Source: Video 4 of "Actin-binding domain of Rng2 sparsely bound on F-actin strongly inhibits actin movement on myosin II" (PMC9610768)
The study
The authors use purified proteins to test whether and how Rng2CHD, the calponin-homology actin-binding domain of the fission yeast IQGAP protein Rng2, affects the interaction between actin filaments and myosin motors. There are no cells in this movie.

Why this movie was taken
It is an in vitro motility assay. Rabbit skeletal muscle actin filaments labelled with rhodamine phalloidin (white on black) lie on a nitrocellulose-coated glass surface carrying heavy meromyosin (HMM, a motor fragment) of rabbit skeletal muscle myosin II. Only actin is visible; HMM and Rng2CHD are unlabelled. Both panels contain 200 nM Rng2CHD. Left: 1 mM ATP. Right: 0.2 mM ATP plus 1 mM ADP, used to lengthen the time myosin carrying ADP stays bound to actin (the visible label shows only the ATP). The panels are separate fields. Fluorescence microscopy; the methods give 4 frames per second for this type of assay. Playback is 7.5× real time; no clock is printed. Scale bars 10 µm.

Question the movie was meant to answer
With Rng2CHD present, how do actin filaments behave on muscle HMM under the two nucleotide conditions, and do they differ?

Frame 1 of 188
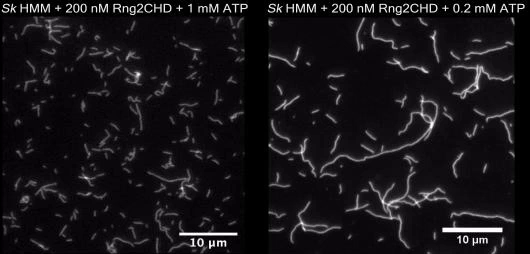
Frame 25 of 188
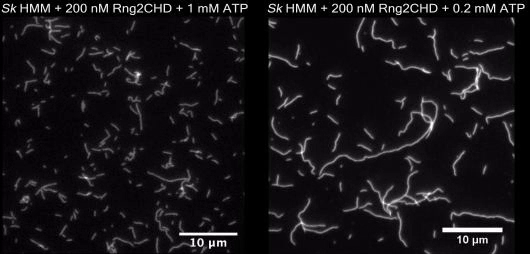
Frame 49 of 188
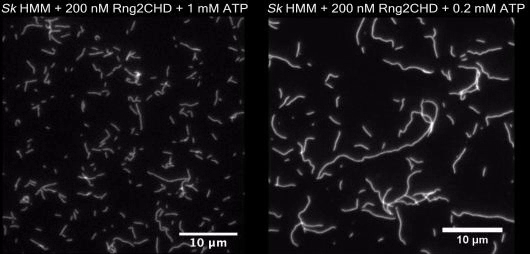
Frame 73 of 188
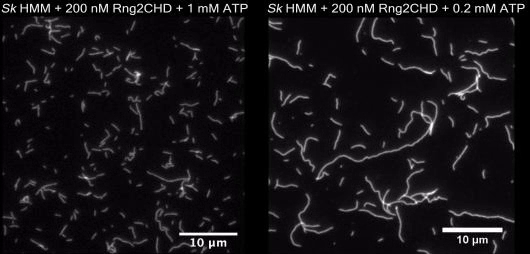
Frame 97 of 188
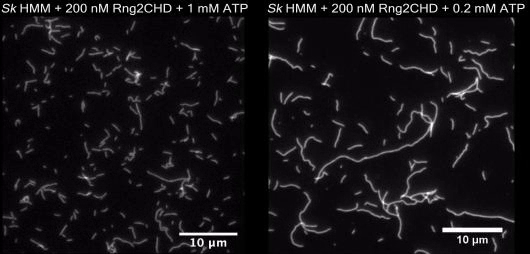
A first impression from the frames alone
The normal nucleotide dependence is inverted: actin glides at 0.2 mM ATP plus ADP but is almost arrested at 1 mM ATP. Seen: with ADP added, nearly every filament, short or long, glides along its own axis at about 0.06 µm/s. At 1 mM ATP the field is almost superimposable from start to end, with only a minority creeping by tenths of a micrometre. Established: without an inhibitor, lower ATP and competing ADP slow HMM-driven gliding. Inference: with Rng2CHD present, the limiting problem at 1 mM ATP is probably too little productive attachment rather than slow release, so heads that stay longer with ADP regain some drive. ATP level, ADP and starting filament length all differ between two single fields, so the cause is not isolated.

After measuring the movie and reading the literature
ADP keeps Rng2CHD-stalled actin moving, as already published
With the yeast protein fragment Rng2CHD present, nearly all tracked actin filaments on muscle myosin are stopped at 1 mM ATP while most glide slowly with less ATP plus ADP; this is real, and the source paper itself measured, plotted and explained it.

What could not be tested comes first: ATP and ADP were changed together, on separate surfaces, one field each, and no other movie opened contains added ADP (0 of 5). The cause is therefore inferred; only the contrast is seen.

The contrast is clear. With 200 nM Rng2CHD, 135 of 136 tracked filaments at 1 mM ATP stay below 0.02 um/s, while 72 of 80 exceed it in 0.2 mM ATP plus 1 mM ADP; for filaments of at least 1.5 um, 0 of 42 against 44 of 48. Mean speeds are 0.003 and 0.051 um/s, and tips on the right give 0.070. The gap exceeds tenfold in every length class, which answers the first reader's worry about length. Drift and repeated frames are excluded.

Timing was checked because the left panel is also the 200 nM panel of Video 2, labelled 1x there. Uninhibited filaments there advance 1.04 um per frame, which at the published 4.1 um/s gives a quarter of a second, as stated. That panel is no independent repeat. Video 3, on myosin filaments, is: near-arrest at 100 nM beside a mobile control. Dictyostelium myosin II keeps moving actin at 200 nM.

The interpretation is partly right. Too little productive force is a fair inference, but arrested filaments are held, with only nanometres of sideways jitter, and with Rng2CHD they stay on HMM but not on bare surfaces. A brake is needed as well. The authors propose this: few force-producing A-M-ADP events against drag from weakly bound heads, rescued when ADP lengthens the tension-bearing state. Fig 7 supports weaker binding in ADP. Fig 8 cuts against simple rescue: in ATP plus ADP, Rng2CHD still removed most S1 binding. A direct but very weak Rng2CHD-myosin link is another possible brake. I put the authors' account at about 0.65.

'Inverted' applies only at 100-200 nM; without Rng2CHD, 1 mM ATP is faster (3.5 versus 0.27 um/s). The curves cross because sensitivity differs.

All of this is published. The text states the reversal and cites Video 4, Fig 1B plots it, its legend gives 0.0057 versus 0.079 um/s, and Fig S1 shows distributions. My speeds are somewhat lower than published but agree in direction. The nearest other work I opened, PMC5524339, shows faster HMM sliding with a slow-release mutant myosin. As a discovery the finding is ordinary: real, published and explained.

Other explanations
1. Filament length: about 0.02. Against: more than tenfold contrast in every length class.
2. HMM density or dead heads differing between two surfaces: about 0.08 as main cause. For: one field each, separate surfaces; 17% immobile even without Rng2CHD. Against: published dose curves cross and each condition has 100-110 filaments.
3. ADP heads undo the Rng2CHD-altered actin or displace Rng2CHD: about 0.10. For: long-lived heads speed HMM sliding in another system. Against: Fig 8 shows S1 binding still nearly abolished in ATP + ADP. Rng2CHD is unlabelled here.
4. Rng2CHD crosslinks actin to HMM as the brake, and ADP heads pull through it: about 0.13, may coexist with the main account. For: held filaments and HMM-dependent landing. Against: affinity for myosin is very weak, Kd about 19 uM and called unreliable by the authors (Fig S8).
5. Frame-rate mismatch between panels: below 0.02.
Low ATP versus added ADP as the cause cannot be separated; V3 at 0.5 mM ATP is still near-arrested, with a different motor form and dose.

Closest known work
Nearest: PMC9610768 (source, opened): same movie, same comparison, same conclusion; nothing is left as new in the observation. 
PMC5524339 (passages read): trace G680V mutant myosin II, with slow Pi/ADP release and long actin attachment, makes actin slide about twofold faster on muscle HMM; same in that longer-lived heads can raise speed, different in having no added ADP rescue and no inhibitor. 
PMC8315802 (not opened, abstract only): the Rng2 domain 'curly' bends actin on membranes. 
PMC6155018 (not opened, abstract only): omecamtiv prolongs attachment and activates muscle despite suppressing the working stroke. 
PMC9737397 (not opened, abstract only): MgADP raises force in heart strips. 
Warshaw 1990 and Shirinsky 1992 are known only as cited by the source.

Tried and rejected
Filament length as cause: rejected. Drift and repeated frames: none. Left panel as an independent repeat of Video 2 right: rejected, same clip (frame-specific noise correlation weak after rescaling and compression, but it peaks at the same frame and the focus dip coincides). '1x' versus '7.5x' labels on that clip: resolved by displacement per frame. Tip tracking on the left: noise-limited. Loose tethering of arrested filaments: rejected. V6 section splitting by frame difference failed. V3 right goes blank from frame 196 and those frames were left out. V5 was not opened.

